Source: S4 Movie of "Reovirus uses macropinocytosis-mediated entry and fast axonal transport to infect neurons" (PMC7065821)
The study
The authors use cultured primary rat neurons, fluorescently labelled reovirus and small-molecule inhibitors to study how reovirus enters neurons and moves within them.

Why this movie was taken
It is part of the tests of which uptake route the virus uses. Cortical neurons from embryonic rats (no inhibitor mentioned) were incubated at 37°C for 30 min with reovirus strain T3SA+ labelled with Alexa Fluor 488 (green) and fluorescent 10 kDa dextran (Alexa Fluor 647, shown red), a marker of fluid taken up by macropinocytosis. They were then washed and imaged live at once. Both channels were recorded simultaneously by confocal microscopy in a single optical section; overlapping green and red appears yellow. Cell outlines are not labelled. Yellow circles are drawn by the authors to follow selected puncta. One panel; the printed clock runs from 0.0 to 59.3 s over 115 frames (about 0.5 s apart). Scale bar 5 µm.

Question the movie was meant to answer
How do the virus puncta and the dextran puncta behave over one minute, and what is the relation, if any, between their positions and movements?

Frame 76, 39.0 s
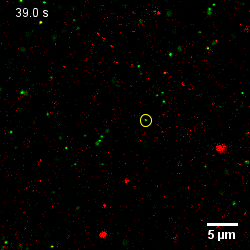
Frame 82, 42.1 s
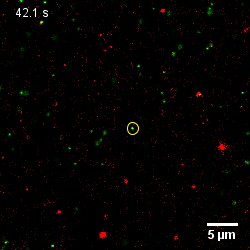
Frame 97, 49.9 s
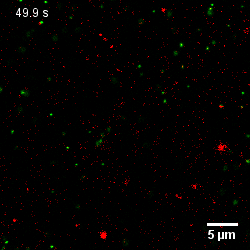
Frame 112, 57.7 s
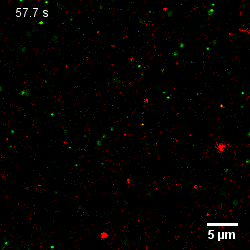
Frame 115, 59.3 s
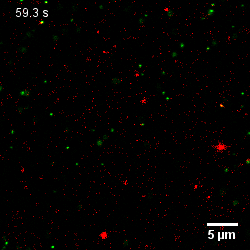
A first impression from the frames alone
A travelling fluid endosome stops at a long-stationary virus and stays with it, so a shared punctum may form late. Seen: the dextran body that left the middle of the field runs toward a dim virus already sitting there since the first frames. It arrives at about 47-50 s and stops on or against it. For the last ~9 s the two stay together while other passing overlaps separate within a second or two. The dextran looks broad at arrival, then smaller and more overlapped with virus. Inference: this could be docking, kiss-and-run or fusion between separately loaded endosomes. It would show that some virus-dextran sharing can arise after uptake and need not record a common entry event, which bears directly on the movie's question. Caveats: the resident virus showed occasional dextran pixels earlier, dextran fades over the minute, and resolution cannot show membrane merging.

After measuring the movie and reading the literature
A virus-carrying fluid vesicle stops at another virus
In one event in one movie of living neurons, a fluid-marked vesicle that already carried virus signal ran about 9 µm, stopped on a second, parked virus spot that had no fluid marker just before, and overlapped it for the last 10 seconds; whether the two joined or merely lay together cannot be told.

What cannot be tested comes first. No membrane, content-mixing or surface-virus label is present, and the movie ends ten seconds after contact. This is one event in one movie, and no other movie of the paper pairs virus with dextran.

The observation itself is real. A virus punctum on the right can be followed from the first frame, moving only with the general drift. In the five seconds before contact it had no dextran signal above background. A dextran body sat parked about 9 µm away for 37 seconds, ran at about 1 µm/s, slowed, and stopped on the virus at frame 96. From frame 100 to the end the centres lay within 0.2 µm. Among 38 stable dextran-free virus puncta it is the only one with a dextran encounter of two frames or more.

The first reader missed that the dextran body already carried virus. Green lies in it from frame 1, while two brighter dextran bodies have almost none, so this is not leakage between channels. Two green spots converge and one remains. Its later intensity matches their sum, although it dips for the first five frames after contact. It is as narrow as the resident alone, which in synthetic pairs disfavours separations above about 0.16 µm.

Is that joining? I put physical association at about one half and fusion at about one quarter. The stop, tight overlap and intensity sum favour it. Against it, the pair never moves as a unit and its jitter is not shared. The resident may even be outside the cell: S4 Fig A shows that many virus puncta remain on the surface at 40 minutes. In the paper's own Fig 5E, two co-labelled puncta appear to meet at a pause and leave separately, and in S3 two virus puncta touch and are later apart. Dextran loss on arrival is uninformative, because red is clipped and focus may differ.

The source paper does not describe this event in the passages and figures I examined. It raises endosome fusion as one explanation for multi-virion puncta and scores dextran by kymograph overlap. Merging of virus-carrying endosomes is established and counted for dengue virus, axonal endosome fusion for prion-protein carriers, and virus-dextran co-transport for adenovirus in motor neurons. What is left is a single candidate case in neurons with reovirus. It is a caution for reading overlap as shared entry; it does not overturn the inhibitor results or the 65% figure.

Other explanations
1. Coincident position without joining, about 43%. Either both pause at a shared stop, or the resident is virus still bound to the cell surface and the vesicle lies under it. FOR: the neurons were washed and imaged at once; in S4 Fig A, at 40 min in cortical neurons, many puncta in the representative micrograph are extracellular (by eye); a dextran-free, immobile punctum suits this; in Fig 5E two co-labelled tracks meet at a pause and leave separately (my reading); S3 contacts separate. AGAINST: tight, lasting overlap and the rarity of encounters.
2. Resident lost from focus at contact, leaving the traveller's own virus, about 5%. FOR: traveller green varied 170-418; stable puncta elsewhere changed 1.5-1.6-fold; the spot shifted about 1 px toward the approach side; green dipped at frames 96-100. AGAINST: the later sum matches two objects and exceeds any earlier traveller value outside the frames where a drawn circle overlapped it.
3. Bleed-through, noise, drift or a brief passing overlap, under 2%: excluded by pure-dextran bodies, stable puncta and 20 frames of overlap. Two passers cleared in about 2 s: a circled virus crossing the same dextran body (frames 59-63) and a green passer at the joined pair (108-111).
Dextran loss on arrival does not decide: red is clipped and coarsely quantised and focus may differ.

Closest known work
Nearest: PMC2592694 (opened passages), live dengue virus tracking: virus-carrying endosomes merge with other Rab5 or Rab7 endosomes; 45% of Rab5 carriers joined existing Rab7 endosomes. Same kind of event; differs in non-neuronal cells, with membrane markers and counts. Left as new: only one candidate event in neurons, reovirus with dextran, with fusion unproven.
PMC7065821 (opened, source): names endosome fusion as a possible cause of multi-virion puncta; shows no event.
PMC2677547 (opened passages): CAV-2 adenovirus in motor neurons, about 75% co-transported with Alexa 647 dextran. Same assay; no late acquisition in the passages read.
PMC8694590 (opened passages): homotypic fusion of late endosomes carrying mutant prion protein in axons; cargo differs.
PMC9359993 (opened passages): kiss-and-run of Rab5 vesicles at sorting endosomes with cargo flow; no virus.
PMC4973667, PMC8980073 (abstracts only): macropinosome maturation and fusion, no neurons.

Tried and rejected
Bleed-through: rejected with two pure-dextran bodies. Drift: stable puncta tracked. Repeated frames: none. Green gained from the circled virus crossing the dextran body at frames 59-63: rejected, green present from frame 1. Shared motion as a fusion test: no power, both static. First censuses included clock and scale-bar text; redone with text masked and circles excluded. The first S3/S5/S6 census printed no numbers; redone without S6; S3 hits were tracker hops or transient contacts. My first limit of 0.1 µm from one pair model was relaxed to about 0.16 µm after testing unequal and rotating pairs.

